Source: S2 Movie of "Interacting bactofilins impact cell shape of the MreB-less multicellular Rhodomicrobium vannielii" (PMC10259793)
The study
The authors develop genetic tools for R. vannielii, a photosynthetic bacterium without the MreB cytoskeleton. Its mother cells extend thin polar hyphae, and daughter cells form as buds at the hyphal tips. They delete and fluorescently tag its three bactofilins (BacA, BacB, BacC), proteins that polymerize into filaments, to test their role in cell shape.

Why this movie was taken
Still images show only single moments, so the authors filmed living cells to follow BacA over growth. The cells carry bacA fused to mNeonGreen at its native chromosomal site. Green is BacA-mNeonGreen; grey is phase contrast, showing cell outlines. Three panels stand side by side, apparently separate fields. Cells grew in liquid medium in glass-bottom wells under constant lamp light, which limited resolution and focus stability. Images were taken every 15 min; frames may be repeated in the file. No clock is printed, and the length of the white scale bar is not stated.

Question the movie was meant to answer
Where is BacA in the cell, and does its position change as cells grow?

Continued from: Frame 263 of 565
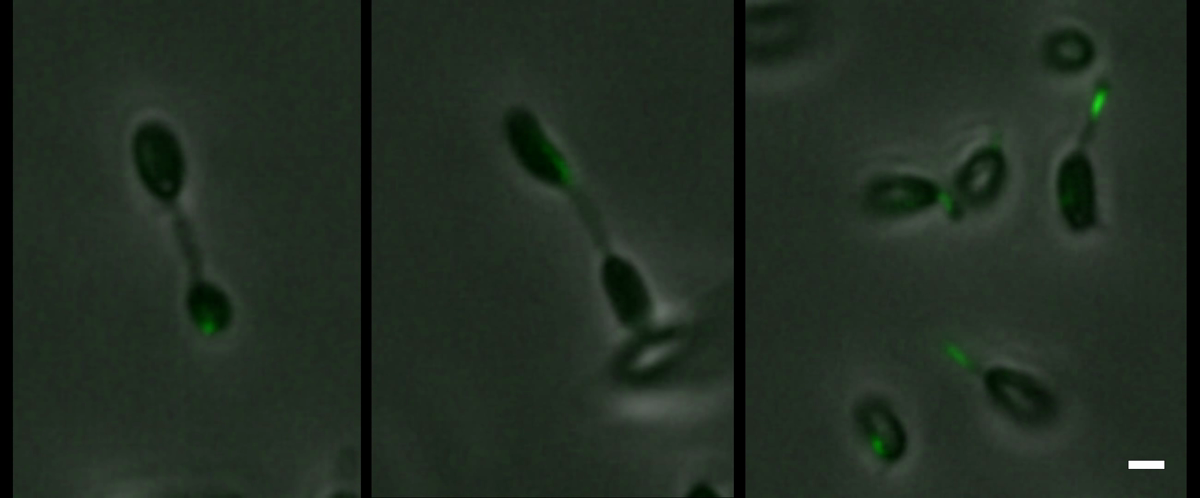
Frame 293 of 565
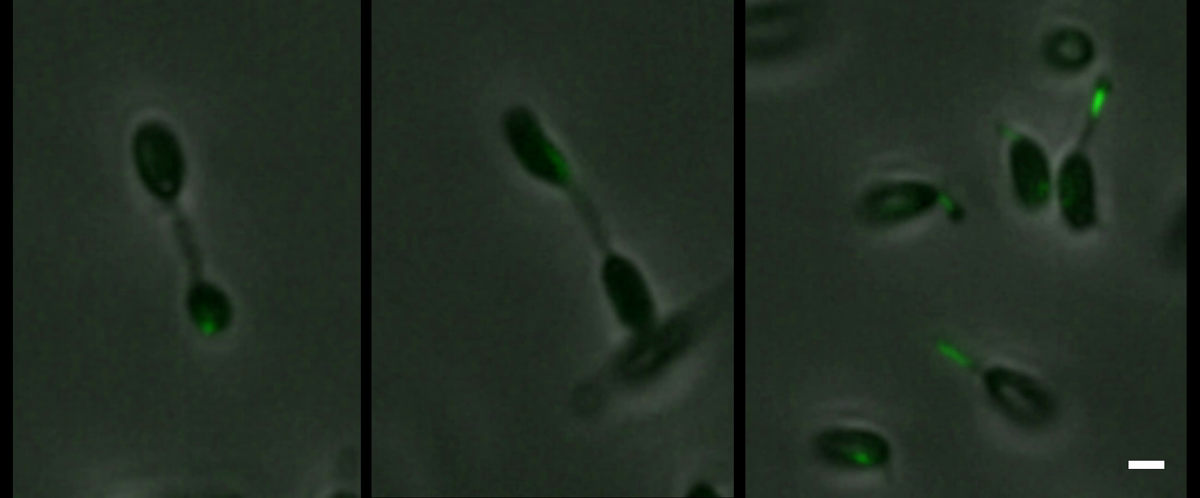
The upper right cell's bud becomes recognizable: the dark point at its hyphal tip darkens and widens over this hour, and BacA remains a compact segment immediately behind it. BacA thus sits at the border between hypha and daughter from the first sign of swelling.

The middle daughter stops lengthening at about 80% of its mother's length and keeps BacA along one flank near the hypha-facing end, over three imaging steps. It neither separates nor shows a hypha.

The right panel's leftmost cell keeps BacA in its short outgrowth after the cell touching it swings away. This confirms that the signal belongs to this hypha, with a dark tip still ahead of it. That neighbour, now beside the upper right mother, has faint BacA at one pole and a second spot near the other, so BacA may occupy two sites in one cell, but one late view cannot establish that.

The lowest cell turns onto its side, and its off-centre BacA streak turns with it, as expected for an envelope-associated assembly; an out-of-focus hypha now shows at the pole nearest the streak. The lower hypha's BacA reaches slightly farther out, though focus could contribute.

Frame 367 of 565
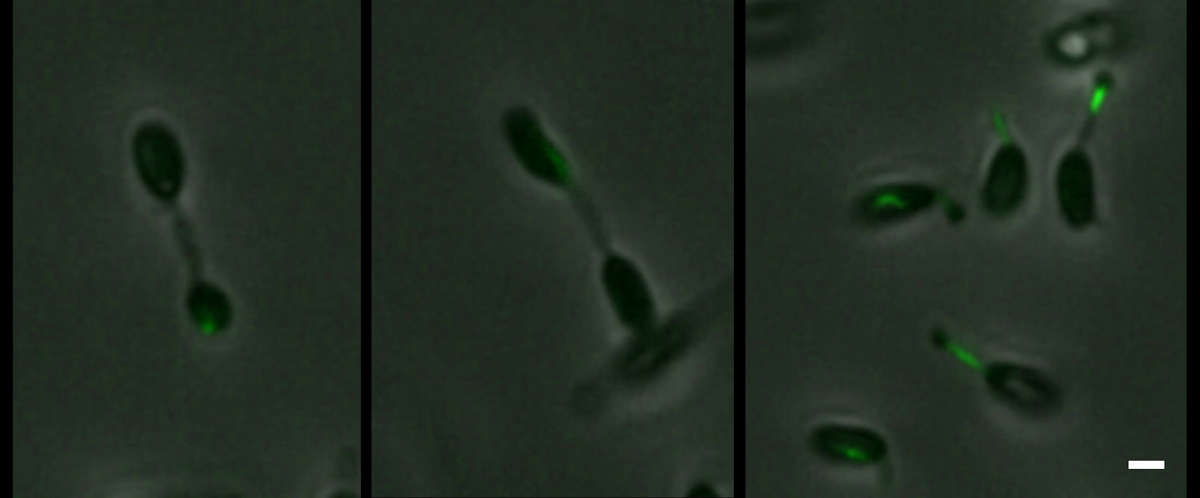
The right panel's leftmost cell builds a second BacA assembly, this time inside the mother body. Faint signal sharpens over several imaging steps into a bright streak that finally curves, roughly tripling in strength, while BacA in the short hypha falls to about half and the dark tip rounds slightly, probably an early bud. BacA may be leaving the hypha to reassemble in the mother, or newly made protein may polymerize there. Sharper focus could help reveal the streak, but the opposite changes in body and hypha make focus alone less likely. So BacA does not always move outward.

The upper right bud rounds up and grows while its compact BacA segment stays just behind it; meanwhile the faint patches in that mother's body dim further. The lower hypha gains a small dark tip, probably the start of swelling, with BacA just behind it. Its BacA also reaches nearer the mother, so that bare neck was not a stable sign of outward movement.

The cell beside the upper right mother swings away and loses its second spot, weakening my suggestion of two sites there; its hyphal BacA becomes clearer, perhaps with some lengthening. The lowest cell keeps its body streak as its out-of-focus hypha becomes more distinct. The left and middle panels show no new images.

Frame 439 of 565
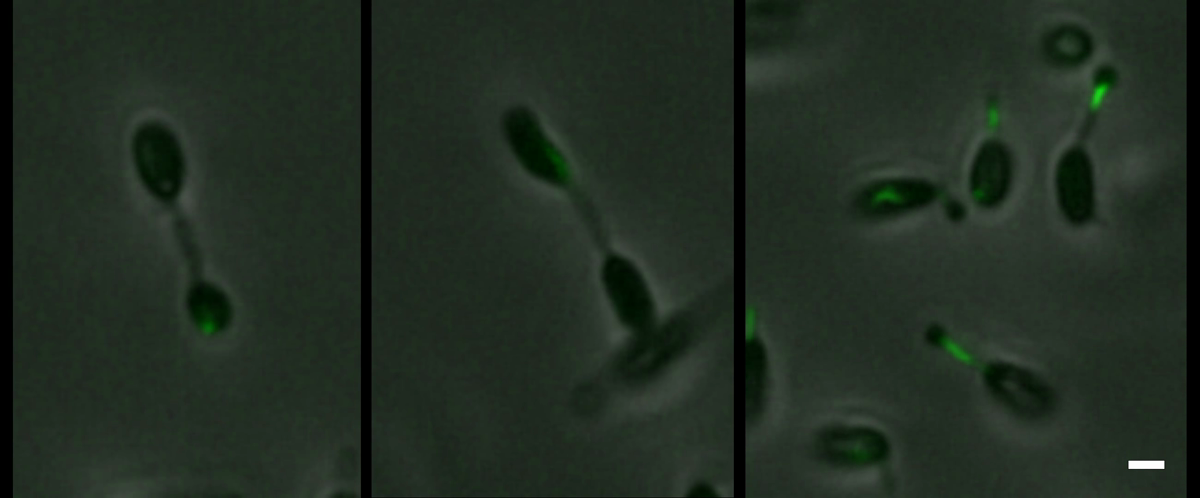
The upper right cell enlarges its small round bud at the tip, with BacA still compact just behind it. The lower hypha's tip also rounds into a small bud, while its BacA streak draws toward the bud and leaves a short bare stretch near the mother. The two cells therefore show different arrangements at a similar bud size: a short segment against the bud in one, a long streak along the hypha in the other.

The cell beside the upper right mother abruptly regains a BacA spot at the pole opposite its hypha, and the spot persists as the body rocks. Two sites in one cell therefore now look real, and I discounted them too readily; rolling or focus probably hid the second. In the study's wild-type movie a mother later extends a second hypha from this opposite pole, so the spot may mark such a site, though no outgrowth is seen here. Its hyphal BacA also shortens into a distal patch.

The leftmost mother keeps its internal assembly, but its shape alternates between straight and curved, so the curving was not a lasting step. Its small bud barely grows. The lowest cell's streak dims as its body changes focus, so disassembly is unproven.

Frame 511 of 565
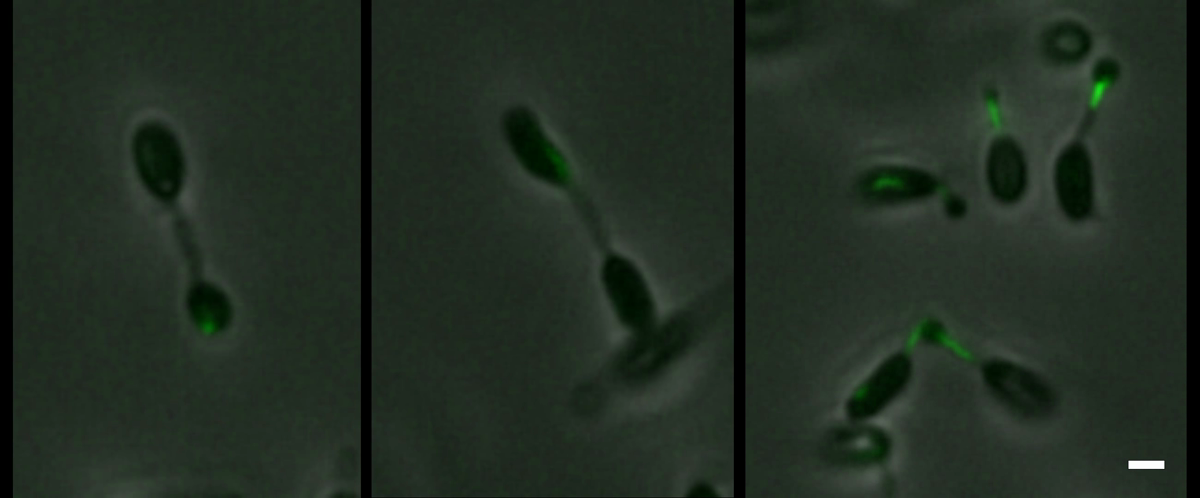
A second cell swings in and rests its hypha against the lower cell's bud, so the bud now appears to have two stalks. This is contact between separate cells, probably by surface adhesion: the newcomer, perhaps the one previously at the panel edge, arrives within one imaging step and then pivots while its hyphal end stays at the bud. It carries BacA in that hypha and, once it settles, a patch near the opposite body pole that persists. Two BacA sites in one cell are therefore seen again, possibly because new assembly begins in the mother before hyphal BacA is gone.

The upper right bud enlarges slightly with BacA still compact behind it, while the lower bud grows steadily and BacA stays along its hypha. The cell beside the upper right mother loses its opposite-pole spot as its hyphal streak lengthens and brightens; redistribution is possible, but its body also shifts focus. The leftmost mother keeps its internal BacA assembly.

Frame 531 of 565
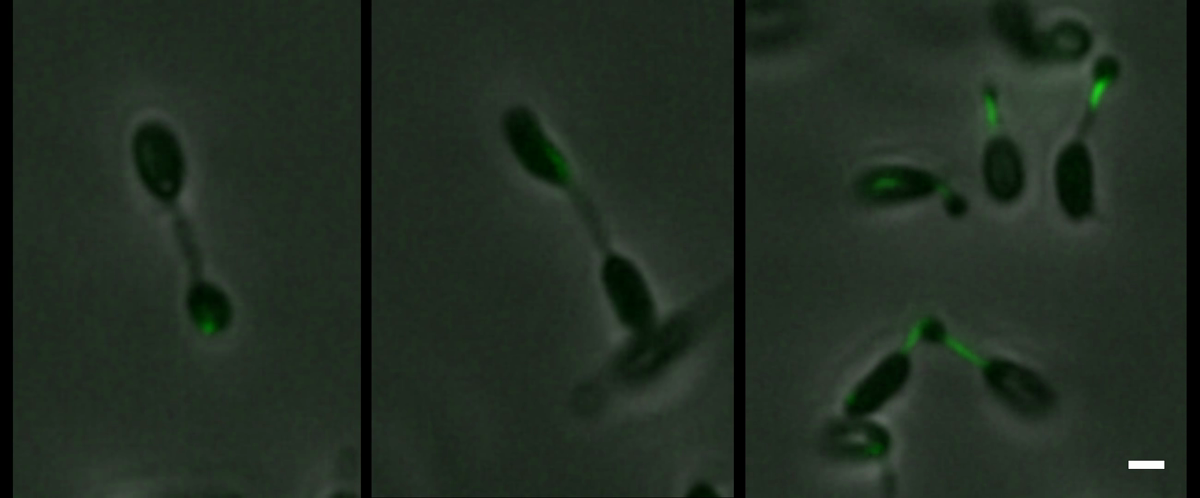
BacA holds its position in nearly every cell over two imaging steps, about half an hour, which is too short to argue for long-lived assemblies. The upper right daughter does not clearly enlarge, and BacA remains a short segment pressed against it, about as compact as the junction foci seen earlier in the left and middle cells. This cell therefore already has BacA at the hypha-bud border; it arrived there before swelling and has not gone into the bud, so it need not be waiting for a later relocation. The leftmost mother likewise keeps its internal assembly beside an unchanged small bud.

The two cells touching at the lower bud stay joined, which supports surface adhesion over a passing encounter. The newcomer keeps BacA in its hypha, while its second patch shifts from the flank to a smaller spot nearer the far pole; compaction is possible, but a slight roll would look similar. Its neighbour's hyphal BacA becomes a thinner line reaching almost to the mother, probably through sharper focus.

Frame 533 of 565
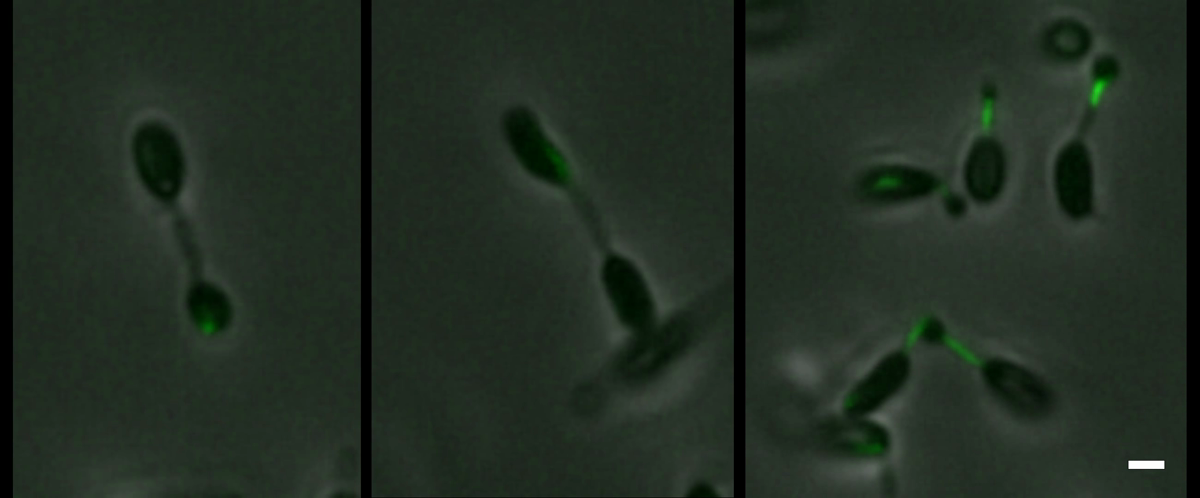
The cell between the leftmost mother and the upper right mother shifts sideways and turns slightly, and its BacA moves with it as part of the hypha. The whole change happens in one 15-minute step, and the body now rests close to its neighbour's small bud. A short dark tip stands out more clearly beyond the BacA segment, which lies just behind it. This may be the first swelling of a bud, with BacA already in place behind it as in the upper right cell, but the turn or a small focus change could also expose a tip that was already there, so growth is not established.

The lowest cell's BacA streak looks slightly broader along one side, probably because the body rolled as an out-of-focus cell came near. The leftmost mother keeps its internal assembly, the upper right bud keeps compact BacA behind it, and the two touching cells stay joined.

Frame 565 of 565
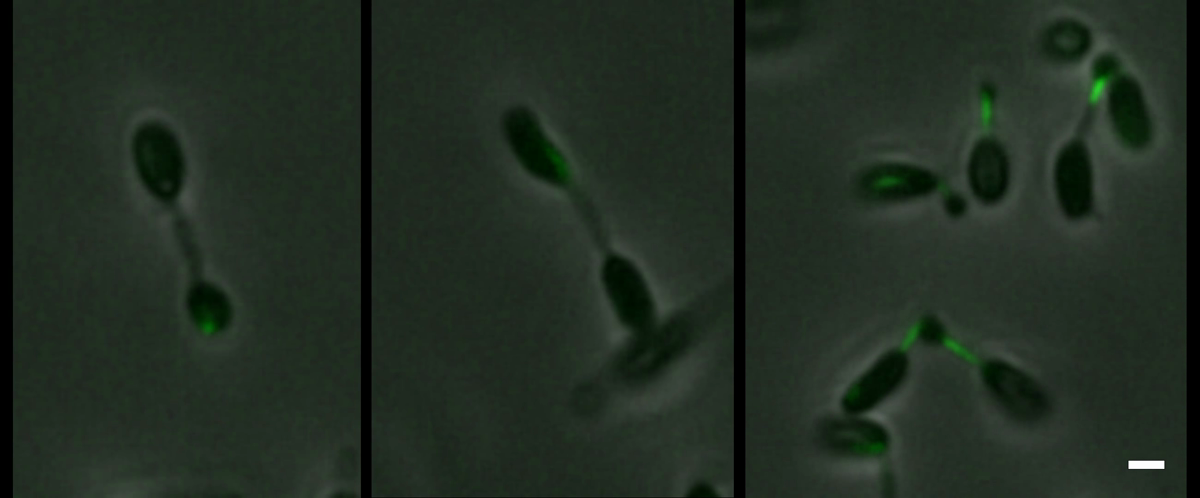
A new cell settles beside the upper right bud. It arrives abruptly and out of focus, then swings and sharpens while one end stays near the bud, so it is probably tethered there by surface adhesion. Its body carries only diffuse signal, with no focus or visible hypha. This could be a young swarmer whose BacA has not yet assembled, but pigment autofluorescence or a hidden pole is also possible. It arrived from outside, so it is not a daughter released here.

BacA stays compact behind that bud and holds its position in the other hyphae over this last hour. The neighbouring cell's dark tip does not enlarge, so its suspected budding remains unconfirmed. The second spot in the left of the two touching cells persists, lying a little back from the far pole along the flank, so this cell still has two BacA sites.

Over the movie, BacA's position changes with growth, from hypha to bud junction or bud, but entry into the daughter is seen clearly in only two cells. The left and middle panels stopped updating long ago, so those daughters' later fate is unknown, and BacA's function is not tested here.

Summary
*R. vannielii* grows a thin hypha from a mother pole and builds a daughter at its tip, while BacA occupies a changing part of that axis. Each image is held for about 7.5 frames, so at 15 min per image the right panel spans 18.75 h. The left panel has new images only to frame 202 (6.75 h) and the middle only to frame 284 (9.5 h); both then repeat their last image. At the start, BacA lies in young hyphae or at poles. By frame 37 (1.25 h) it sits farther out in the middle cell's lengthening hypha. That cell's tip swells by frame 105 (3.5 h), and BacA condenses at the bud junction at frame 119 (4 h). The left cell does the same at frame 150 (5 h); its BacA is then diffuse in the bud for one image (frames 195–201, 6.5 h) and lies at the free pole in the last one. In the middle bud, BacA moves in along one flank from 6.5 h while the bud grows to about 80% of its mother's length. The right-panel cells bud later: the upper hypha from about frame 250 (8–9 h), the lower from about frame 325 (10.5–11 h).

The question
BacA is mainly in the hypha, usually behind the growing tip, and its position does change with growth. It shifts outward as hyphae lengthen (left, middle, upper right and, more slowly, lower cell). It condenses at the bud junction after swelling begins in the left and middle cells. The upper right cell has the reverse order: BacA is compact at the hyphal end for hours before its bud appears, then stays against the bud. The lower cell keeps a long streak behind its bud, and the leftmost right-panel cell loses most hyphal BacA, so there is no single sequence. In *Hyphomonas neptunium*, BacA also leaves the stalk base and reaches the distal stalk before budding [PMC10945521]. Entry into the daughter is seen in two cells, with different endpoints: free pole on the left (one image only), flank near the hypha in the middle. Focus, rolling and 15-minute sampling hide how BacA moves. No separation is seen. Function is not tested.

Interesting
1. BacA in the left bud goes from junction to diffuse to free pole in two imaging steps, while total signal in hypha and bud stays almost constant. This suggests disassembly and reassembly of one pool. In the study's wild-type movie, an attached daughter grows its next hypha from that pole, so BacA may mark it; that is a guess from one image. Faster imaging, a polymerization mutant and longer filming of daughters could test it.

2. BacA also assembles in mother bodies. The right panel's leftmost cell forms a streak there as hyphal BacA falls by about half (frames 293–367, still present at 565), and two other cells hold a second spot near the pole opposite the hypha. Wild-type mothers can grow a second hypha from that pole, so these may be preparations for another growth site. The assemblies are fairly certain, their purpose a guess. In the upper right cell the opposite occurs: body patches fade as hyphal BacA strengthens, perhaps a supply, perhaps partly bleaching. Photoconvertible BacA would separate recycled from new protein.

3. Separate cells come to rest at buds (frames 457–565), one with its hypha touching a neighbour's bud. Buds or hyphal ends may carry adhesive, perhaps seeding aggregates. The contact is clear, but true adhesion is only probable. Lectin staining and gentle flow could test it.

